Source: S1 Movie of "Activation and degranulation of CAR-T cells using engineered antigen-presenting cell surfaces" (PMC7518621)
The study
The authors print circular antibody micropatterns on glass to stand in for the surface of a target cell, and use them to compare human non-transduced (NT) T cells with CAR-T cells directed against CD19 or GD2, in fixed samples and by live imaging.

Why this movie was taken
It is the live-imaging example of a single NT T cell (activated and expanded from human blood, no CAR) on spots of anti-CD3 antibody, which binds the native T cell receptor complex. Red: the antibody spots, labelled with Alexa Fluor 568 (stamp pillars 5 µm wide, 5 µm spacing); the glass was also incubated with the adhesion protein ICAM-1. Green: the calcium dye Fluo-4, brighter when intracellular calcium rises. A thin green line in later frames is probably the tracked path of the cell, though the paper does not say so. Single panel, 20x confocal, about 12 frames per minute (5 s apart); the printed clock runs from 0 to 245 s. Scale bar 20 µm (from the matching figure).

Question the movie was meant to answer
How do the calcium signal and the movement of an NT T cell behave over time on the anti-CD3 pattern, and are the two related?

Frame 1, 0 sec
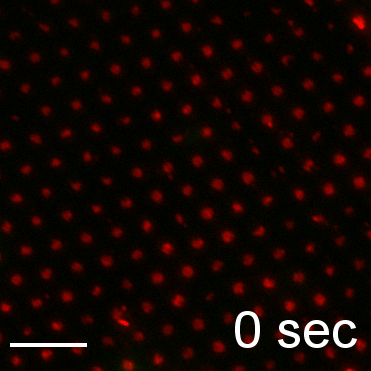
The system is a single human T cell, already activated and expanded in culture but carrying no CAR, about to meet a surface that imitates a target cell only in small patches. Each printed anti-CD3 spot can cluster native T cell receptor complexes. In T cells generally, this activates Lck and ZAP-70, then PLCγ1. The IP3 it makes empties the ER calcium store, and STIM proteins open Orai channels, so calcium enters and Fluo-4 brightens. ICAM-1, incubated on the glass, offers the integrin LFA-1 a grip for crawling. Because the spots are only a few micrometres wide and separated by gaps, a T cell can touch one or a few while still exploring. In thymocytes meeting antigen, calcium rises sharply as movement drops [PMC3660248], and the experiment asks whether calcium and movement are linked here.

At 0 s the antibody lattice is in place, with some spots incomplete or smeared, so the stimulus will vary locally. No cell is clearly signalling: Fluo-4 is nearly absent. Very faint haze lies between two neighbouring spots and near another at the field's edge; these could be T cells at resting calcium, or debris. A third, even fainter smudge over the lower half of the lattice sits inside a wide, barely visible ring, as a dye-loaded cell far above the focal plane would look. It is therefore probably still in the medium, touching no receptor ligand.

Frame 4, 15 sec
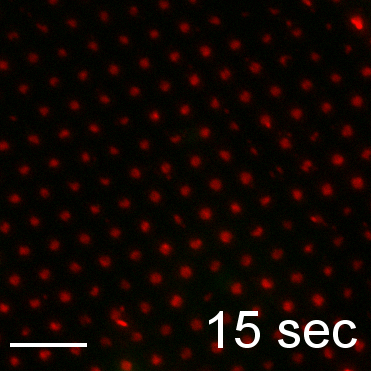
A T cell is being carried in from the medium and has not yet reached the antibody surface. Its faint Fluo-4 smudge, already present at 0 s, travels about 19 µm across the lattice in 15 s, some 7 µm per frame at first and about 5 µm in the last. That is 60–85 µm/min, several times faster than T cells crawl, so currents in the medium must be moving it. Meanwhile the wide out-of-focus ring around it tightens from about 15 to 11 µm in radius and its centre brightens, as expected of a dye-loaded cell sinking toward the focal plane. It passes over several anti-CD3 spots without stopping, so LFA-1 and the T cell receptors probably have no grip yet.

Nothing here shows receptor triggering: the brightening goes with sinking, so no calcium rise can be read from it. The haze farther up the lattice keeps its place and brightness, which fits an attached, quiet cell or fixed fluorescent material. The one at the field's edge flares three- to fourfold at 5 and 10 s and is faint again at 15 s, beside the same spot. It is cut by the edge, so slight movement in and out of view could explain this as well as a brief calcium flicker.

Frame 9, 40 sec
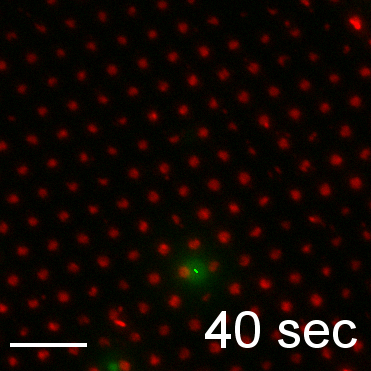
The T cell lands on the lattice and gets its first grip. It moves about 8 µm in these 25 s, mostly before 30 s, then only 0.6–0.8 µm per 5 s frame, ending between two anti-CD3 spots and overlapping the edge of one. The abrupt slowdown fits a cell touching down and catching hold, perhaps through LFA-1 on ICAM-1 and receptors on the spot edge.

Fluo-4 at its centre brightens about eightfold, but the wide ring closes in over the same seconds and the body has shrunk to a compact disc by 35 s. Most of this brightening is therefore probably the cell coming into focus. A calcium rise on first contact could be hidden inside it, so store release and Orai entry cannot be judged yet, nor can a stop signal: landing alone would link slowing with brightening.

The object at the field's edge is brighter than at 15 s and now lies on the other side of its spot, having shifted nearly 3 µm. This makes a live cell more likely than fixed material, although part of its brightening may come from moving farther into view. The haze farther up the lattice stays faint and fixed.

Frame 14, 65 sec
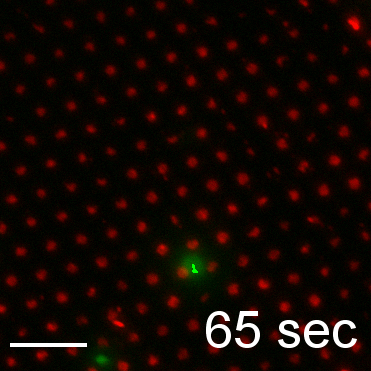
The T cell now holds its place rather than exploring, with a calcium signal that has reached a modest level and stays there. Its Fluo-4 body creeps only about 1–1.5 µm in 25 s, mostly between 50 and 55 s, toward a third anti-CD3 spot, and the short, folded track shows jostling without sustained travel. At roughly 9 µm across including its blurred margin, against about 8 µm between spots, the cell could probe several spots at once, perhaps held by LFA-1 and small receptor clusters. Fluo-4 is flat from 45 s onward: engagement may still be too weak for strong Orai entry.

The object at the field's edge behaves differently, moving about 3 µm away from its spot into the gap between neighbours while its compact Fluo-4 signal persists. Near 7 µm/min, this fits known T cell crawling and further supports something alive. Its bright core is only about 3 µm wide, half that of the tracked cell, so it may be a small cell, a cell fragment, or a T cell showing only part of itself in this plane. Visible Fluo-4 therefore does not by itself mean arrest, though its actual calcium level is unknown.

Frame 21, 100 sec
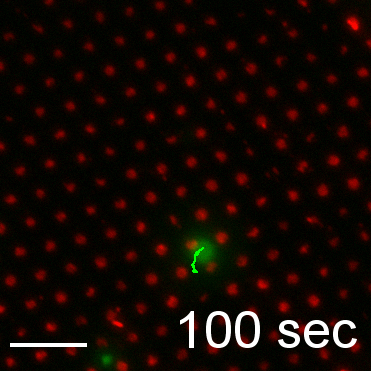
The T cell has resumed crawling, so its hold near 65 s was a pause and not a lasting arrest. It lets go of the anti-CD3 spot it had overlapped, covers the edge of the next by 85–90 s, then turns into the gap among three spots. Its path is about 6 µm in 35 s, roughly 10 µm/min and within the known T cell range, for nearly 5 µm of net progress. It is quickest at 80–85 s, almost still at 85–90 s as it overlaps the new spot, then faster again after 95 s. Small receptor clusters probably grip briefly before actin-driven movement, with LFA-1 on ICAM-1, pulls the cell on.

Fluo-4 climbs by about a third between 65 and 100 s even as the cell moves. Its width does not change, so a real calcium rise is more likely than sharper focus. A rise of this size is evidently not enough to stop the cell at once.

The smaller object at the field's edge shuttles about 3 µm toward a neighbouring spot by 80 s, then back and slightly beyond, without brightening, which fits probing without commitment.

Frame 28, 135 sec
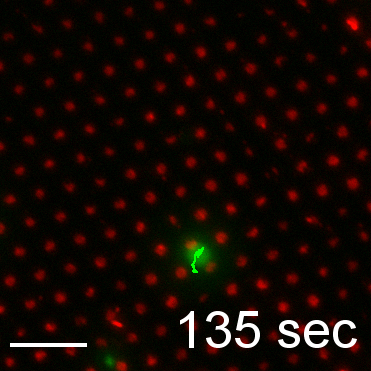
The T cell has paused again, and this hold is steadier than the one near 65 s. It stays in the gap among three anti-CD3 spots, still overlapping the edge of one and reaching another on the opposite side. Its track folds back on itself, with only about 1–1.5 µm of net movement back along its path in 35 s. Contact with several spots at once probably lets small receptor clusters and LFA-1 pull against one another, so that actin-driven pushing produces jostling instead of travel.

Fluo-4 keeps rising, by about a fifth over the interval, with most of the gain between 100 and 105 s and no sharp spike. The rise therefore continues at much the same overall pace whether the cell crawls or rests. The pause came after the signal had been climbing for half a minute, so my earlier argument against calcium stopping it is weaker: arrest may simply lag. Adhesion alone could also explain the hold.

The smaller object at the field's edge keeps its signal and shifts about 1 µm, so its shuttling has also subsided.

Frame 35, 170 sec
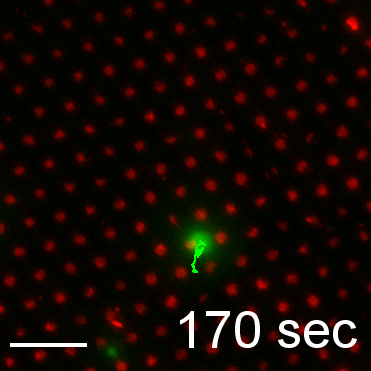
The T cell starts to move again while its calcium signal goes on climbing. By 140 s it shifts onto the anti-CD3 spot whose edge it had overlapped and stays over it until about 155 s, the fullest spot contact so far. By 160–165 s it has slid into the gap toward the next spot, then slows, for a net 3 µm or so in 35 s. Fluo-4 gains about a fifth and is strongest at 165–170 s, the same pace of rise as in the earlier intervals. Fuller contact therefore brought no visible jump. Calcium more likely builds from the summed output of small, changing receptor clusters through PLCγ1 and Orai entry than from any one spot. The halo strengthens along with the cell body and the width stays the same, so sharper focus is an unlikely cause.

The pause near 135 s was therefore not a lasting calcium-driven arrest, and this level of calcium still permits short-range exploration.

The smaller object at the field's edge presses against its spot at 140 and 155 s, then moves nearly 3 µm away into a gap by 170 s, without brightening. Movement here does not require a matching calcium rise.

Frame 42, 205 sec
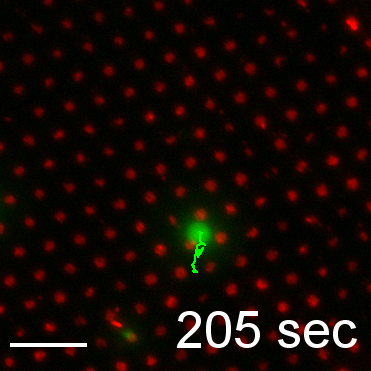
The T cell makes one more short move and then stops, with its calcium signal held at its highest level. Between 170 and 180 s it slides about 2.5 µm off the anti-CD3 spot behind it and settles in the gap among three spots, overlapping the nearest and reaching the edges of the other two. Its track then barely lengthens for 25 s, with almost no movement from 190 s, the firmest hold so far.

Fluo-4 rises another tenth as the cell makes this move and levels off at 180 s, without a spike, at about twice its level at 65 s. Continued Orai entry, fed by small receptor clusters at the spot edges and balanced by calcium removal, would explain the plateau. The cell stops just as the long climb ends, so a stop signal that takes hold only above some level is plausible, but balanced grip on three spots would also hold the cell.

The dimmer, smaller object from the field's edge instead crawls about 6 µm in steps, near 10 µm/min, reaching an anti-CD3 spot by 200 s and looking elongated by 205 s. It has not clearly brightened, so a few seconds of contact has produced no obvious calcium response.

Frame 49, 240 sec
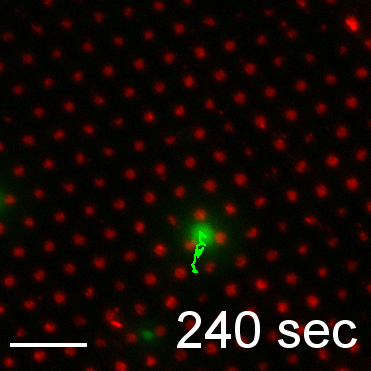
The T cell keeps its arrest, now about 60 s long, while its calcium signal stays raised. It creeps only about 1 µm within the gap among the same three anti-CD3 spots, toward one of them and mostly at 220–225 s, and its track gains just a small side branch. Fluo-4 has slipped by about 7% from the plateau by 240 s, which could be a small real decline, bleaching or a focus change. Receptor clusters at the spot edges probably keep Orai entry going. This longest hold coincides with the high plateau, as a delayed stop signal predicts, but grip on three spots remains an alternative.

The dimmer, smaller object stays over its anti-CD3 spot until about 220 s, then leaves, crawling nearly 4 µm into the gap toward the next spot by 240 s, about 11 µm/min. Roughly 20 s of contact therefore neither held it nor visibly raised its calcium. A third cell, a growing haze at another edge of the field, roughly doubles in brightness as it comes into view, but it is cut by the edge, so arrival and a calcium rise cannot be separated. The bright cell resting while the dim object roams fits a calcium–movement link, though so few examples cannot establish it.

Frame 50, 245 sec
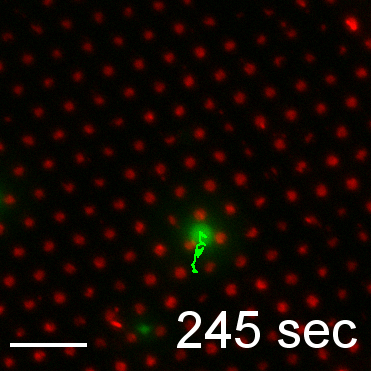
The T cell ends the movie still arrested with its calcium raised. In this last 5 s its Fluo-4 body shifts by only about 0.3 µm among the same three anti-CD3 spots. Its brightness is a few per cent lower again, about a tenth below the plateau but still nearly double its level at 65 s. Bleaching may explain part of this, or calcium removal may be starting to outpace Orai entry.

The dimmer, smaller object keeps crawling, taking a step of nearly 2 µm sideways along the gap instead of on to the next spot, with no clear change in shape or brightness. This quick step probably reflects a brief actin-driven push.

Over the whole run, the landed cell's calcium rose gradually and without a spike. It crawled in short steps, at about 9 µm/min, while Fluo-4 was low and rising, and moved at less than half that speed once the signal levelled off. That order fits a calcium stop signal that acts late, but earlier pauses at lower Fluo-4 show that adhesion may also hold the cell. Separating the two would require blocking calcium entry or removing ICAM-1.

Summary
A T cell carrying no CAR touches patches of anti-CD3, which cluster its native receptors. In T cells generally, this drives PLCγ1, ER calcium release and Orai entry, which Fluo-4 reports, while LFA-1 on ICAM-1 supports crawling. The tracked cell was carried in from the medium, out of focus, from 0 s, crossing more than 20 µm at up to 85 µm/min, and landed beside a spot at about 30–40 s. It paused until about 65 s with flat, modest Fluo-4, crawled about 6 µm of path by 100 s, and paused again until 135 s while Fluo-4 rose. Between 140 and 180 s it moved onto a spot and off again as Fluo-4 kept climbing. From 180 to 245 s it stayed among three spots with high Fluo-4 and crept only about 1 µm. A dimmer, smaller neighbour, possibly a small cell or a fragment, kept roaming, reaching a spot by 200 s and leaving after about 220 s. Receptor clusters and integrin grip probably set this stop-and-go behaviour, but neither was labelled.

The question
Partly answered. The early brightening to 40 s was mostly the cell coming into focus. After that the cell's width stayed the same, so the later change is probably real: Fluo-4 was flat from 45 to 65 s, roughly doubled in a steady climb to 180 s, held, and ended about a tenth lower at 245 s. Movement was short-range and intermittent, about 10 µm net between 40 and 205 s. Mean speed was near 9 µm/min until 180 s and under 4 µm/min afterwards. The longest arrest coincided with the plateau, which fits a calcium stop signal, as reported for thymocytes [PMC3660248] and for Orai1-linked pauses in T cells [PMC5747518]. The link is loose: the cell also paused at lower signal (near 65 and 135 s) and moved while Fluo-4 was climbing (65–100 and 140–180 s). The neighbour shows the reverse pairing, dim and mobile. Dye loading, bleaching and the single tracked cell prevent a firm conclusion, and timing alone cannot show cause.

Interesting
1. The tracked cell made its longest stop in a gap, touching the edges of three anti-CD3 spots (180–245 s). Several small contacts may hold a cell better than one; in another system, single printed anti-CD45 patches under 10 µm held T cells poorly [PMC7991639]. Confidence is low to moderate. Varying spot spacing with and without ICAM-1, while imaging the receptor and LFA-1 at the contact, would test this.

2. The neighbour sat elongated over a spot, left after roughly 20 s, and never clearly brightened. Its bright core was only about 3 µm wide, half that of the tracked cell, so it may be a cell fragment or a partly out-of-plane cell, or it may have a higher triggering threshold, few engaged receptors or less dye. I am fairly sure of the behaviour and unsure of the cause. Transmitted light or a membrane dye, a ratiometric calcium dye, CD3 staining and ionomycin at the end would separate these.

3. The tracked cell's calcium climbed over about two minutes at much the same pace while it crawled, paused and sat on a spot, whereas thymocytes given a strong antigen show a sharp rise [PMC3660248]. Small contacts may build signal gradually. An early peak hidden in the out-of-focus landing cannot be excluded. Confidence is low to moderate. Z-stacks with a calcium-insensitive dye, plus Orai block or uniform anti-CD3, would test it.

